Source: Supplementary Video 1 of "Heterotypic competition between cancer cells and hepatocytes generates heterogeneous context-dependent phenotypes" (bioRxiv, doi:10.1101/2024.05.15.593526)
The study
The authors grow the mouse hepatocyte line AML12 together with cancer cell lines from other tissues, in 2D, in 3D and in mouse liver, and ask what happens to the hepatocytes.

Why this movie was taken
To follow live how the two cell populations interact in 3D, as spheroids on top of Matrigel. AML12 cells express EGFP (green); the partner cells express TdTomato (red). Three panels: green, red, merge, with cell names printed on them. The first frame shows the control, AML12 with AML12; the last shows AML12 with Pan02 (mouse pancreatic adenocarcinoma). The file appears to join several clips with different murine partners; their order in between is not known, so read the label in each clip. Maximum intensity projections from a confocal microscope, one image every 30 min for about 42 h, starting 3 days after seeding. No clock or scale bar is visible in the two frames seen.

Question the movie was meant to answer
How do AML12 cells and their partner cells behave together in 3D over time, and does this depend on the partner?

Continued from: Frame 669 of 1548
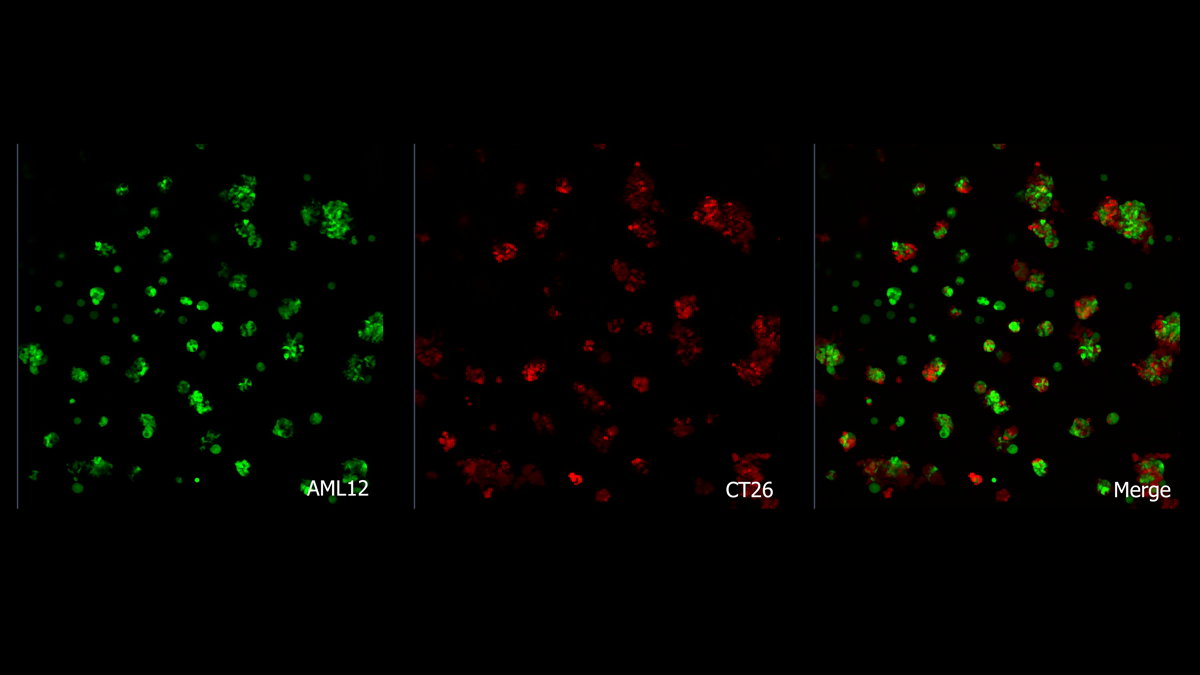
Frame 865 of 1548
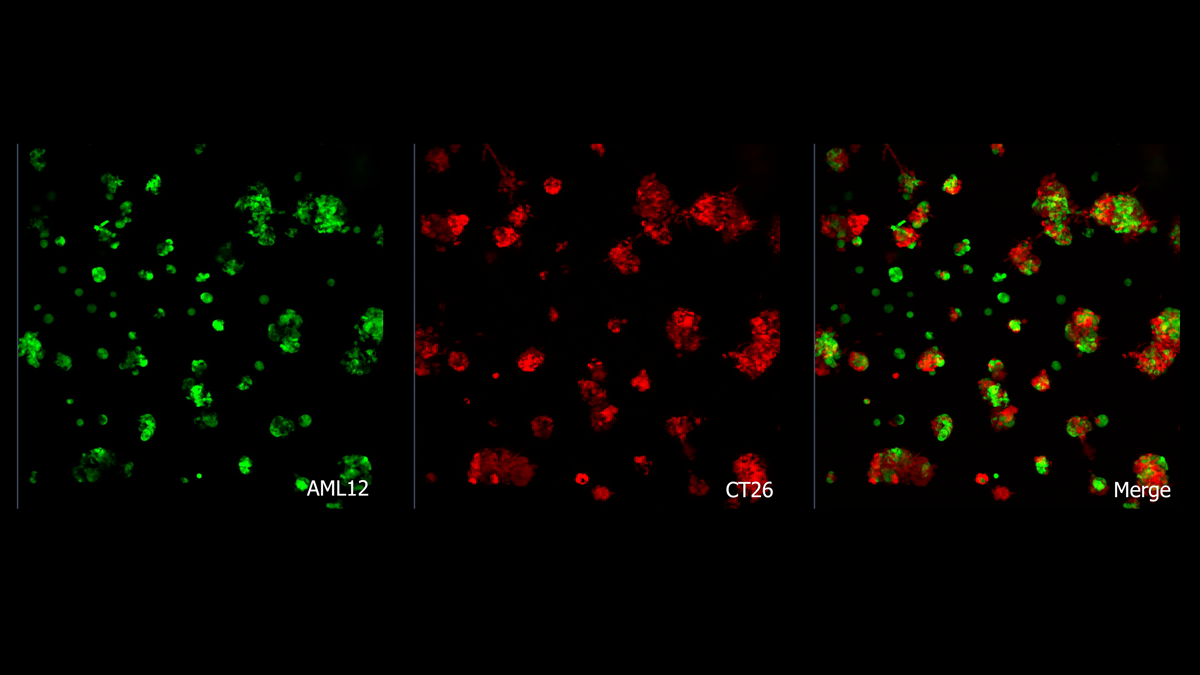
The CT26 cells are pulling neighbouring spheroids together while most AML12 cells remain with them. From one of the two largest clusters they extend thin processes toward the other, bridge the gap about midway, then thicken the link, and AML12 signal later lies along it as well. Elsewhere, two mixed spheroids and a smaller neighbour draw into one cluster. Traction through shared matrix and cell contacts probably drives this. Late strands from other spheroids suggest growing motility, but no 4T1-like sheet forms.

CT26 signal gains area faster than AML12 signal, which fits faster growth, though TdTomato brightening may exaggerate it. The area carrying EGFP also rises, by about a fifth, so the hepatocytes as a whole are not being eliminated. One hepatocyte body is the exception. It is round and bright until CT26 cells from the spheroid below reach over it, and its EGFP then falls to about a quarter within some six hours as CT26 signal spreads across the same place. Each label is projected separately, so overlying CT26 cells should not hide EGFP unless they scatter much light. Death or engulfment is therefore possible, as is a shift in depth. Most other isolated AML12 bodies stay compact.

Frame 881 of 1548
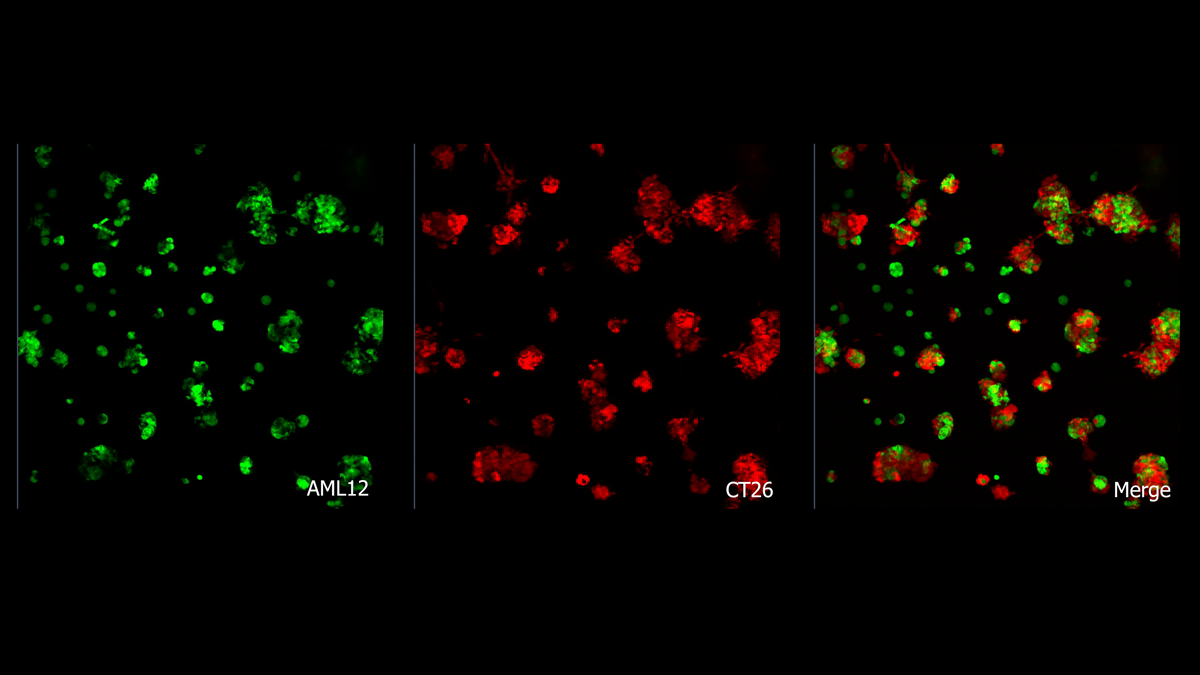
The CT26 and AML12 cells change little over this interval, which probably covers about three hours. The CT26 bridge between the two largest clusters neither thickens noticeably nor breaks, and the thin strand from the neighbouring mixed spheroid to one of these clusters also holds. These links are therefore more than brief probing contacts; adhesion between cells or to the matrix probably stabilises them. The clusters do not draw measurably closer, so any traction along the links is slow or balanced by anchorage to the gel.

AML12 patches keep their places within the mixed clusters. One bright AML12-only cluster does move, closing most of its gap to a CT26-rich spheroid, so hepatocytes are still being drawn toward CT26 cells. None is visibly lost. That argues against rapid hepatocyte elimination by CT26, but leaves gradual displacement or occasional death open. The control and B16 cultures were similarly still late in their clips, so this pause is not evidence for a CT26-specific arrest.

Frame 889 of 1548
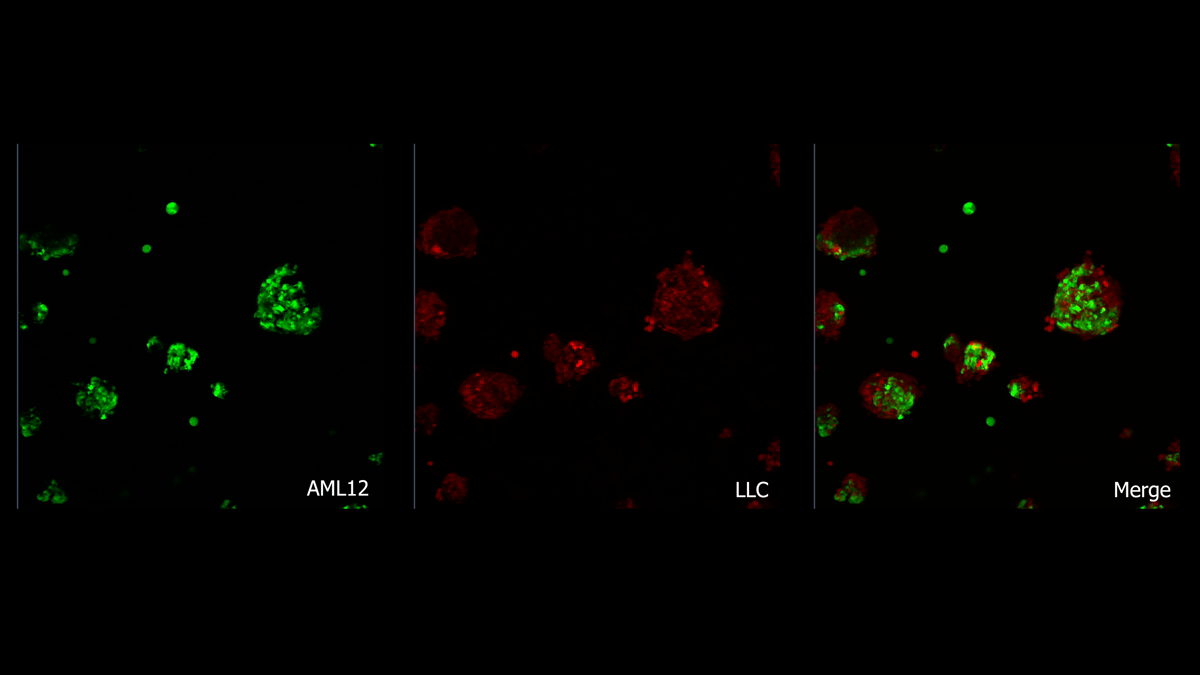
The culture is now EGFP-AML12 with TdTomato-LLC, the mouse Lewis lung carcinoma line, so the fewer, larger spheroids mark a new partner and not fusion of the CT26 clusters. LLC cells make up much of most mixed spheroids and are packed into rounded masses. A few rounded cells or short buds protrude from the largest, perhaps an early sign of loosening or outward migration.

AML12 cells adhere within these masses but lie unevenly. They form a broad, fragmented network with LLC cells in its gaps in the largest spheroid, an off-centre patch in another, and only a thin band along one side of a third. Partial sorting, LLC growth around them or earlier hepatocyte loss could each explain this. The few AML12-only bodies are small, round and smooth, unlike the broken patches in LLC contact. LLC signal is dim, so its extent may be underestimated, and hepatocyte loss cannot be judged from this starting point.

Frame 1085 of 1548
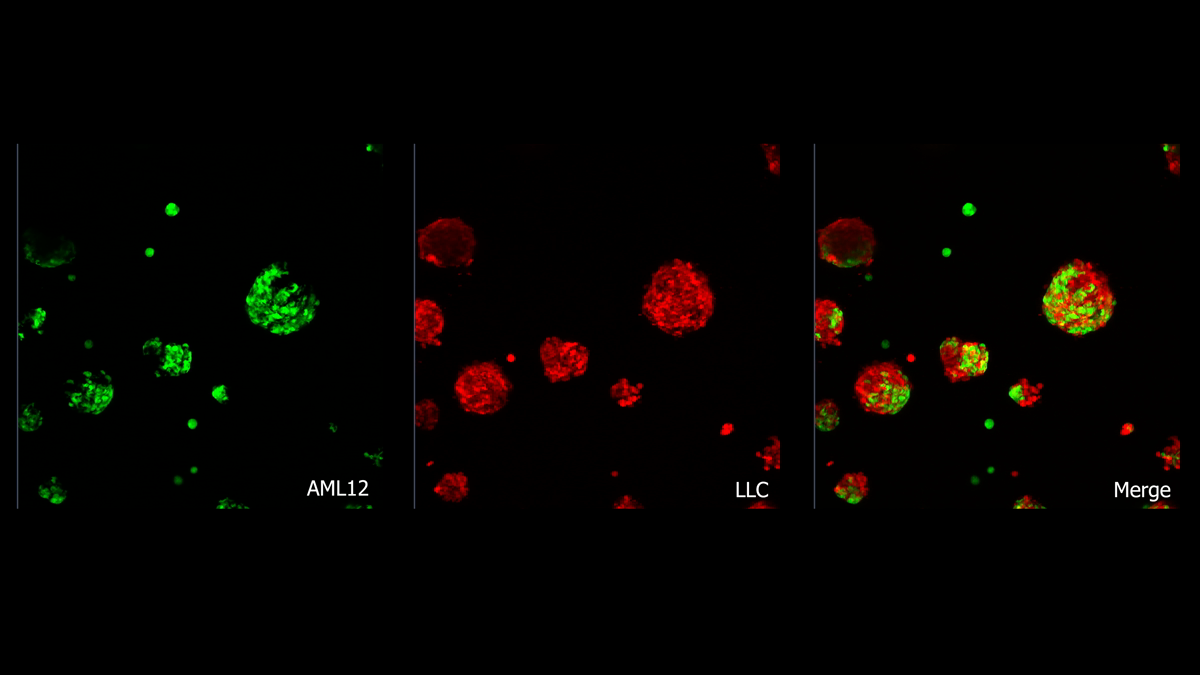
The LLC cells are consolidating their spheroids instead of invading. The rounded cells at the lower margin of the largest spheroid are drawn in around midway, and its upper bud shortens and is absorbed late, so my suggestion that these marked loosening or outward migration looks wrong. The notch in the lobed spheroid also fills as its LLC lobes round together. Cohesion and cortical tension probably smooth these surfaces, with division perhaps filling the notch. TdTomato brightens throughout, fastest early, while outlines barely widen, so brightness alone is weak evidence for growth.

AML12 cells persist in the large mixed spheroids, but their network rearranges: in the largest, patches become more streaked and a gap opens where LLC signal lies, which suggests intermixing or local displacement. In the spheroid near the field edge, the AML12 band fades early and stays faint; death, covering or a shift in depth could explain it. The prominent AML12-only bodies remain round and bright, so any hepatocyte decline is local to some LLC contacts.

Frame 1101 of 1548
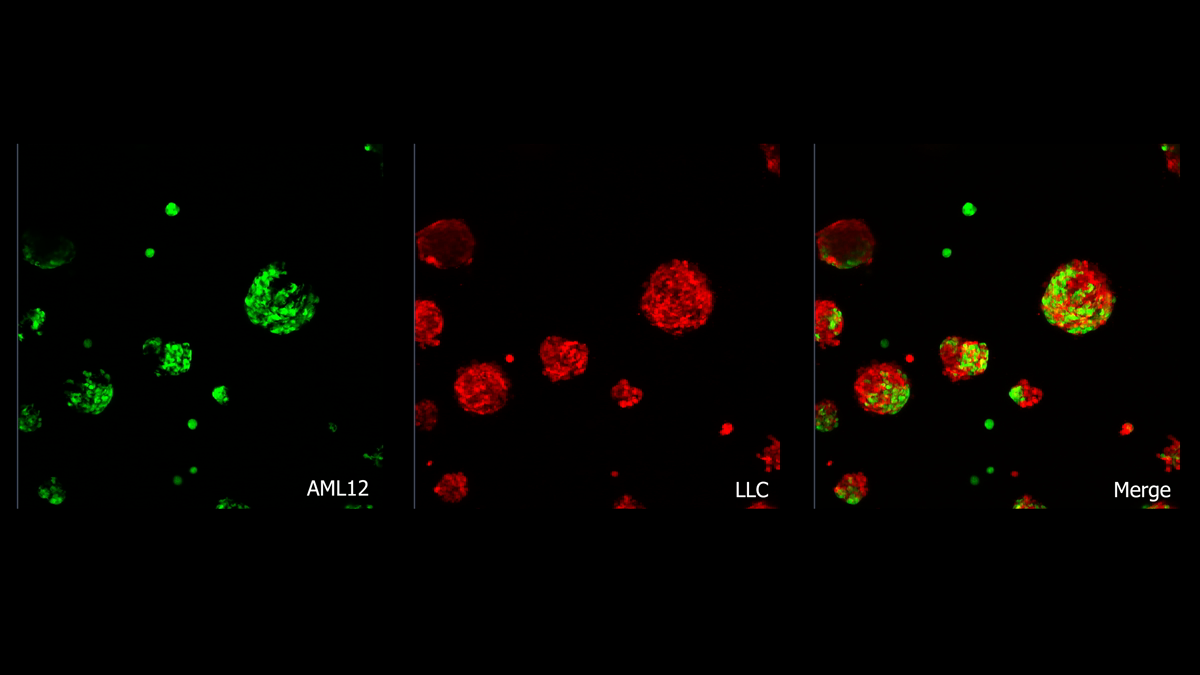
The LLC cells continue to consolidate. In the small cluster capped by AML12 cells, separate LLC cells projecting from the far side draw inward, mostly in the second half, leaving a more compact mass while the hepatocyte cap keeps its place. Cell adhesion and cortical tension probably drive this, as in the larger spheroids. The larger spheroids keep their size and place, and the AML12 gap in the largest perhaps opens slightly further, which fits slow rearrangement.

One tiny, already dim AML12-only body, beside the LLC spheroid whose AML12 band had faded, loses its EGFP steadily and is almost gone by midway, roughly an hour and a half. A small piece of LLC signal lies against it, and it shifts slightly toward the spheroid as it fades, so it may be in LLC contact or being drawn in. Drift out of the imaged depth, death of the cells or uptake by LLC cells could each explain the loss; its gradual course fits sudden rupture least well. Other isolated AML12 bodies persist, including another dim one, so a single loss does not establish elimination by LLC.

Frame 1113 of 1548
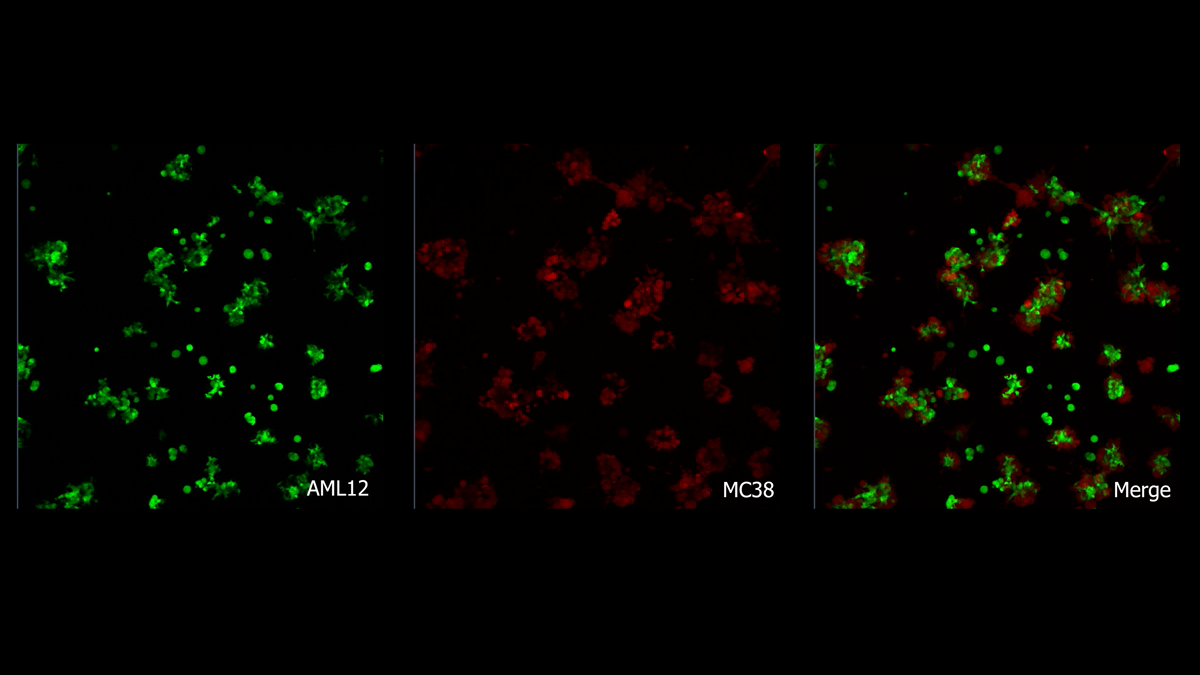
The culture is now EGFP-AML12 with TdTomato-MC38, a second mouse colon carcinoma line, so the many small clusters mark a new partner and not break-up of the LLC spheroids. MC38 cells surround and interleave with AML12 cells in loose, ragged clusters. They extend short projections into the gel, and strands already link several clusters along one edge of the field, so this population looks motile from the start.

AML12 shape differs sharply with contact. Beside MC38 the hepatocytes form branched, angular networks, some with thin processes pointing outward, while AML12-only bodies nearby are round and smooth. MC38 cells probably wedge between hepatocytes and squeeze or pull them. MC38 signals that loosen hepatocyte junctions, or AML12 migration along matrix the tumour cells have remodelled, could also contribute. EGFP remains strong in most mixed clusters, so this is distortion and not yet evidence of loss. MC38 signal is dim, so its extent may be underestimated.

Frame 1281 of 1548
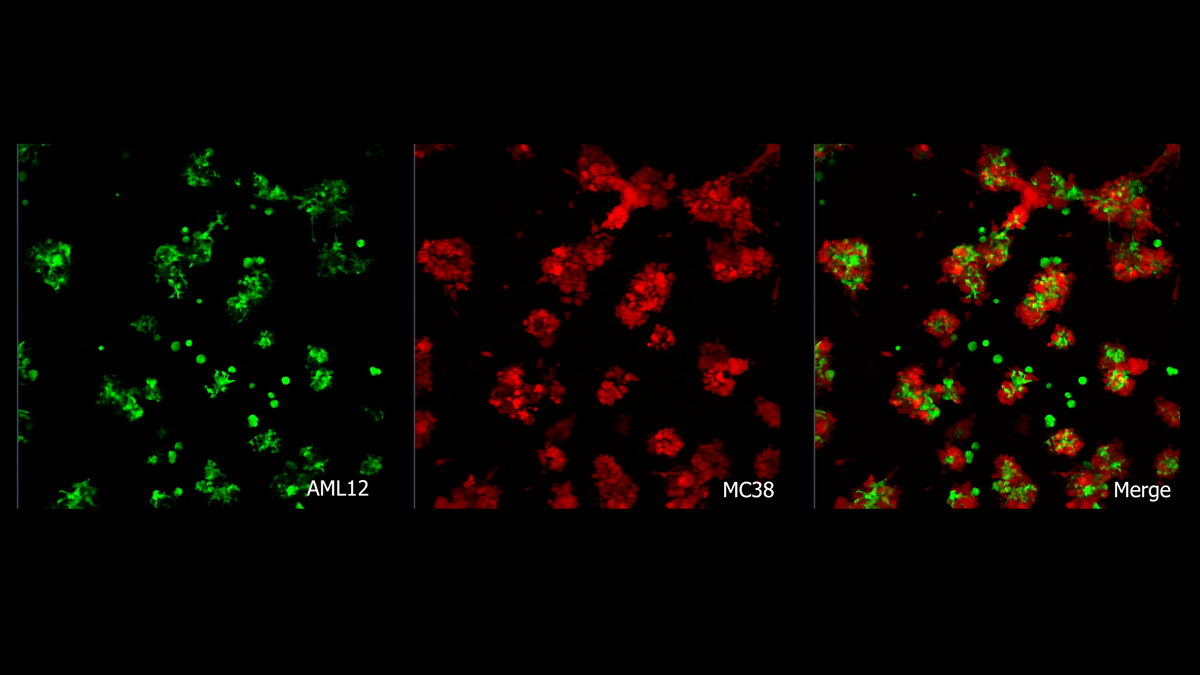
The MC38 cells draw neighbouring clusters together while the hepatocytes among them are rearranged. Near the field edge, a small bright MC38 cluster joins the strand network early, and the junction then thickens into a broad bridge. Elsewhere, a mixed cluster holds still at first, then moves steadily toward a larger neighbour. Elongated MC38 cells already lie in the gap before it sets off. A thin AML12 thread, tipped by an MC38 cell, hangs from the larger cluster throughout and meets the moving one by the end. These cells and the matrix between them probably carry the traction. An MC38-only body similarly joins a mixed cluster, and no 4T1-like sheet spreads out. TdTomato brightens most early, so the modest widening of clusters is better evidence for growth.

AML12 networks become finer and more interwoven with MC38 cells in some clusters, including the one that moves, but the area carrying EGFP does not fall there or across the field. MC38 intercalation and stretching therefore fit better than hepatocyte loss, although single deaths would go unnoticed. Most AML12-only bodies stay round and bright, including a few that end up against an MC38-rich cluster, so mere proximity does not quickly distort hepatocytes.

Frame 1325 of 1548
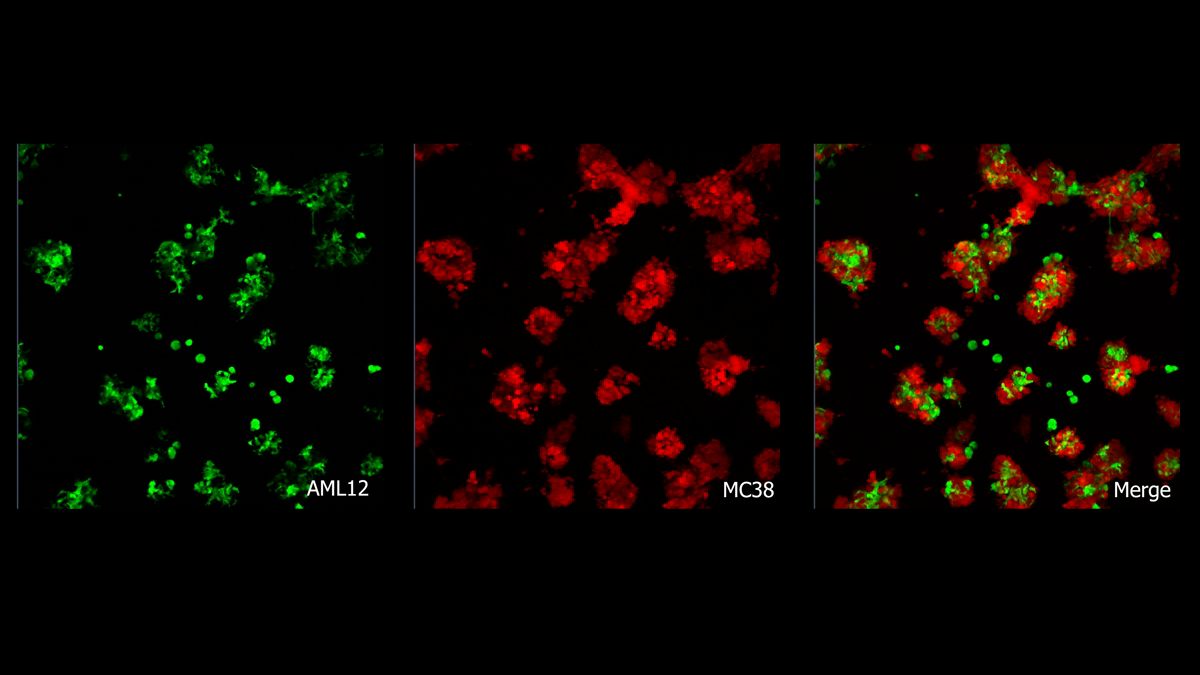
The MC38 cells are still drawing the mixed cluster near the field edge toward its larger neighbour. It moves steadily across the whole interval and nearly closes the gap, while the small cluster near the centre barely moves. So the pull is local and directional, probably traction through the cells and matrix already spanning that gap. The existing MC38 bridge stays thick, and the scattered cells between it and the next cluster neither fill that gap nor spread into a sheet. Elsewhere the larger clusters fill in slightly and look more compact, which fits cohesion plus slow division.

AML12 cells persist, but in the moving cluster their network stays thin and faint. Near the bridge, hepatocytes remain stretched as a strand between clusters, probably because they are pulled along. In one isolated cluster, a rounder central AML12 patch becomes prominent, so hepatocyte thinning is not uniform. AML12-only bodies mostly stay round and bright, with no wave of loss.

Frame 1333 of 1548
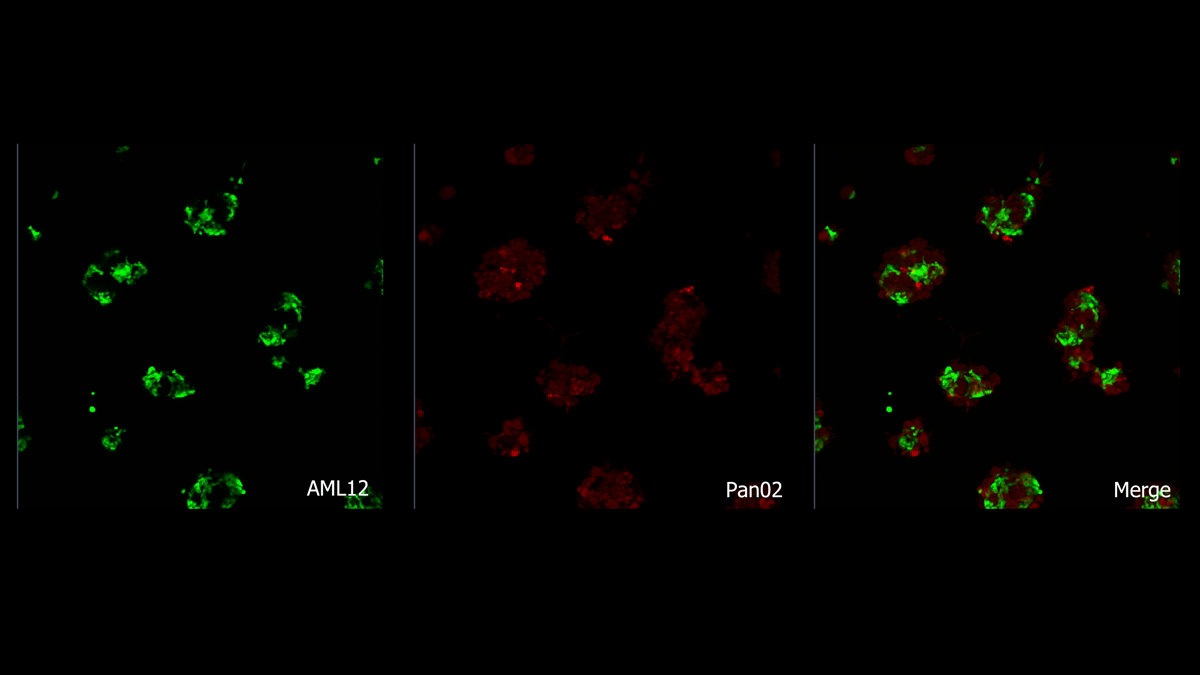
The culture is now EGFP-AML12 with TdTomato-Pan02, the mouse pancreatic adenocarcinoma line, so the sparse field reflects a new partner and not a loss of MC38 cells. Pan02 cells form the bulk of a few well-separated spheroids, with rounded cells bulging from their edges. One spheroid trails a string of cells into the gel and another is long and bent, perhaps early migration or fusion.

AML12 cells are confined to arcs and jagged patches, often curved around areas filled by Pan02 cells, with Pan02 cells outside them as well. Pan02 growth could have pushed a once continuous hepatocyte cluster apart, or the populations may have sorted as they aggregated; earlier hepatocyte death is also possible. EGFP remains bright in these stretched cells, so distortion is clearer than loss. Only a couple of tiny, round AML12-only bodies are evident, leaving little internal comparison. Pan02 signal is dim, so its extent may be underestimated.

